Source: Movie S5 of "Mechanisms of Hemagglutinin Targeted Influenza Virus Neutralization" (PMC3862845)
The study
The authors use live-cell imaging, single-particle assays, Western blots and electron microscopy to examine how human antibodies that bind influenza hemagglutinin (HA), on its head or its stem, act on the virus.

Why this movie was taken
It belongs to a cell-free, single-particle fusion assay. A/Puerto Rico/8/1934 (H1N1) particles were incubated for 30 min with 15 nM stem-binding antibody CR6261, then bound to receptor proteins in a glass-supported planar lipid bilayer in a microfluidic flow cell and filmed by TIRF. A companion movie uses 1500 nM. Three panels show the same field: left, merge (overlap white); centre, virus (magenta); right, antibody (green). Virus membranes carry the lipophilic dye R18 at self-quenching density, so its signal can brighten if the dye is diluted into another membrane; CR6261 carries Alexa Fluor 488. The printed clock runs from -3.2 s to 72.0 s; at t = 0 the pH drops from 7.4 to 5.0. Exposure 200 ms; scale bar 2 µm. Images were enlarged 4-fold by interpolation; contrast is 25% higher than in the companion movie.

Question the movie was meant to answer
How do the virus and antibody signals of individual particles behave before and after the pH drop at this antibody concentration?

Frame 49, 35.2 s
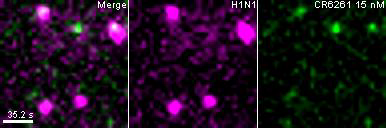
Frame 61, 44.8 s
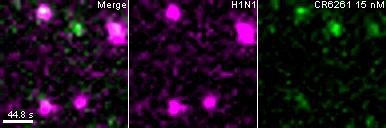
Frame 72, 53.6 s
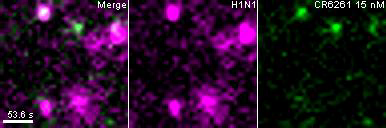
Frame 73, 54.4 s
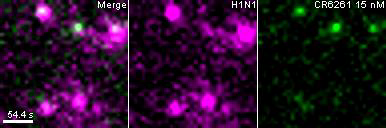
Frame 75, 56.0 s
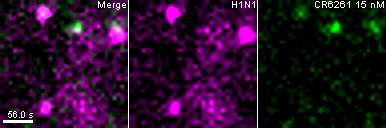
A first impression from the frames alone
Antibody-bound HA stays as one compact spot for about 42 s after the viral lipid has spread away. Seen: R18 flares from 29.6 s and disperses over a few seconds, while CR6261 keeps a compact spot at the same place to 72.0 s with no visible widening. Known: R18 reports lipid mixing only, and a free membrane protein in a fluid bilayer should spread. Inference: the antibody-bound HAs are corralled. Possible causes are arrested hemifusion (HA still on the viral side), attachment to matrix, receptor binding, or bivalent IgG crosslinking. Stem antibody might thus let lipids mix yet hinder later pore widening or envelope collapse, which R18 alone would score as ordinary fusion.

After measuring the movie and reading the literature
Antibody stays put after viral lipid spreads away
When single flu particles merged their lipid with an artificial membrane, the antibody spot stayed compact at all three antibody-labelled sites in this movie, with no measurable loss at the two bright ones and about a quarter lost at the faint one, but the movie cannot say what holds it there.

The cause of what is described here cannot be tested in this movie: it has no content dye, no Fab comparison and no label on antibody-free HA. What can be tested is whether antibody leaves with the lipid.

At the listed particle it does not. After the flare at 29.6 s about 82% of the R18 signal disappears, while CR6261 goes from 14340±491 to 14426±457 and ends at 13900±307. Free spreading at 0.001 µm²/s would have halved the peak in 35 s. The spot broadens slightly through the movie, but two unfused particles broaden at least as much. About 12% of core pixels are saturated, and a faint far ring rises late, so a small escaping fraction could be missed.

Of four sites that lose lipid, three carry measurable antibody. Two keep it within error, although one is half of a doublet. The third, faint one loses about 22-31% late, unlike its neighbours. In Figure 2B, two of two fused H3N2 particles still show CR8020, judged by eye. Movie S6 contains no fusion, so no second movie repeats the finding.

The simplest reading, which I put at about 55%, is that R18 reports hemifusion or a narrow pore and the virion persists as a particle. Users of the assay call the burst hemifusion, and about 10% of doubly labelled influenza particles give both lipid and pore signals. Figure 2A draws an HA-covered virion standing on the bilayer after fusion. One expected trace, lipid left at the spot, is clear only at the listed site, marginal at another and absent at a third, which weakens this reading. Matrix attachment, receptor or glass contact, and IgG crosslinking remain possible. The faint site's loss would even fit crosslinking, but it is a single case, and a dim H3N2 particle argues the other way.

The source paper shows the retained spots in Figure 2B-C without comment; its text, Methods and Figures 2, 5, S1, S2 and S6 add nothing on antibody fate after fusion. The nearest paper I opened uses the same design on chikungunya virus and reports antibody lost after fusion by diffusion. What is left as new is a small measured contrast for influenza: two of three sites with no measurable loss, in one movie. Otterstrom 2014, the likeliest prior report, could not be opened.

The observation is real. The stronger claim, that stem antibody corrals HA or hinders pore widening, is untested. Interest is modest.

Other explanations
- Full fusion, HA held as a patch by the M1 layer: about 15%. For: a labelled antibody is reported to leave by diffusion after chikungunya fusion in the same assay design, and that virus has no matrix layer (established knowledge). Against: no direct evidence here.
- HA held by receptor protein, inserted fusion peptides or the glass: about 10%. Not separable here.
- Bivalent IgG crosslinks HA: about 7%. For: C, the weakest-labelled testable site, is the one that loses some signal, as crosslinking would predict; n = 1. Against: the dim H3N2 particle in Figure 2B keeps its spot, and chikungunya antibody was lost after fusion. Fab test missing.
- Stem antibody specifically arrests later pore widening: about 5%. No content dye and no antibody-free comparison.
- Green is not HA-bound antibody (aggregate, fluorescein-streptavidin, neighbour): about 5%. Fluorescein-streptavidin was added and probably explains the early fall in green background (13.6 to 9.4). Some green spots lie away from any virus. Against: B does not drop at t = 0, and its green-red offset matches unfused A.
- Display artefact (saturation hides a loss): about 3%. D, less saturated, is also stable.

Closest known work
Nearest opened: PMC8877538. Same assay design, labelled antibody on chikungunya virus; fusing particles "additionally lost CHK-152 after fusion due to diffusion", and antibody also dissociated at low pH. Same readout, opposite outcome; virus, antibody and pH differ.

What is left as new: a measurement that, for 2 of 3 antibody-labelled influenza particles in one movie, stem-antibody signal does not measurably leave after lipid mixing, and mostly stays at the third.

- PMC3862845 (source, opened): stills show it, without description or quantification.
- PMC3150058 (opened): lipid burst defined as hemifusion, pore seen separately with a content dye; no protein label.
- PMC3578201 (opened): R18 burst scored as hemifusion; no HA tracking in passages read.
- PMC4755761 (opened): models stem-antibody inhibition of hemifusion.
- PMC3407899 (review, opened): same dye logic; no spike-protein spread found in passages read.
- Otterstrom et al. 2014 PNAS (cited in PMC8877538): not opened; my guessed id failed. It could already report this.

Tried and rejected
- Event-linked widening at B: rejected, because unfused A and E broaden at least as much.
- Integrated Gaussian intensity: unstable because background and width trade off, so apertures were used.
- Residual R18 as general evidence for hemifusion: not upheld; clear only at B, absent at F.
- Bleed-through as the source of B's red remnant: not supported by a green-only spot (R 2.9±2.7 for G 57) or by frame-wise correlation (-0.22), but not excluded late.
- Neighbouring aggregate at B: no extra offset.
- My earlier claim that all three sites retain their antibody equally: narrowed, since C loses about 22-31% late.
- All ten searches used; none returned a paper tracking antibody or HA spread after single influenza virion fusion (12, 13, 15, 16, 19, 20, 25, 27, 28, 29).

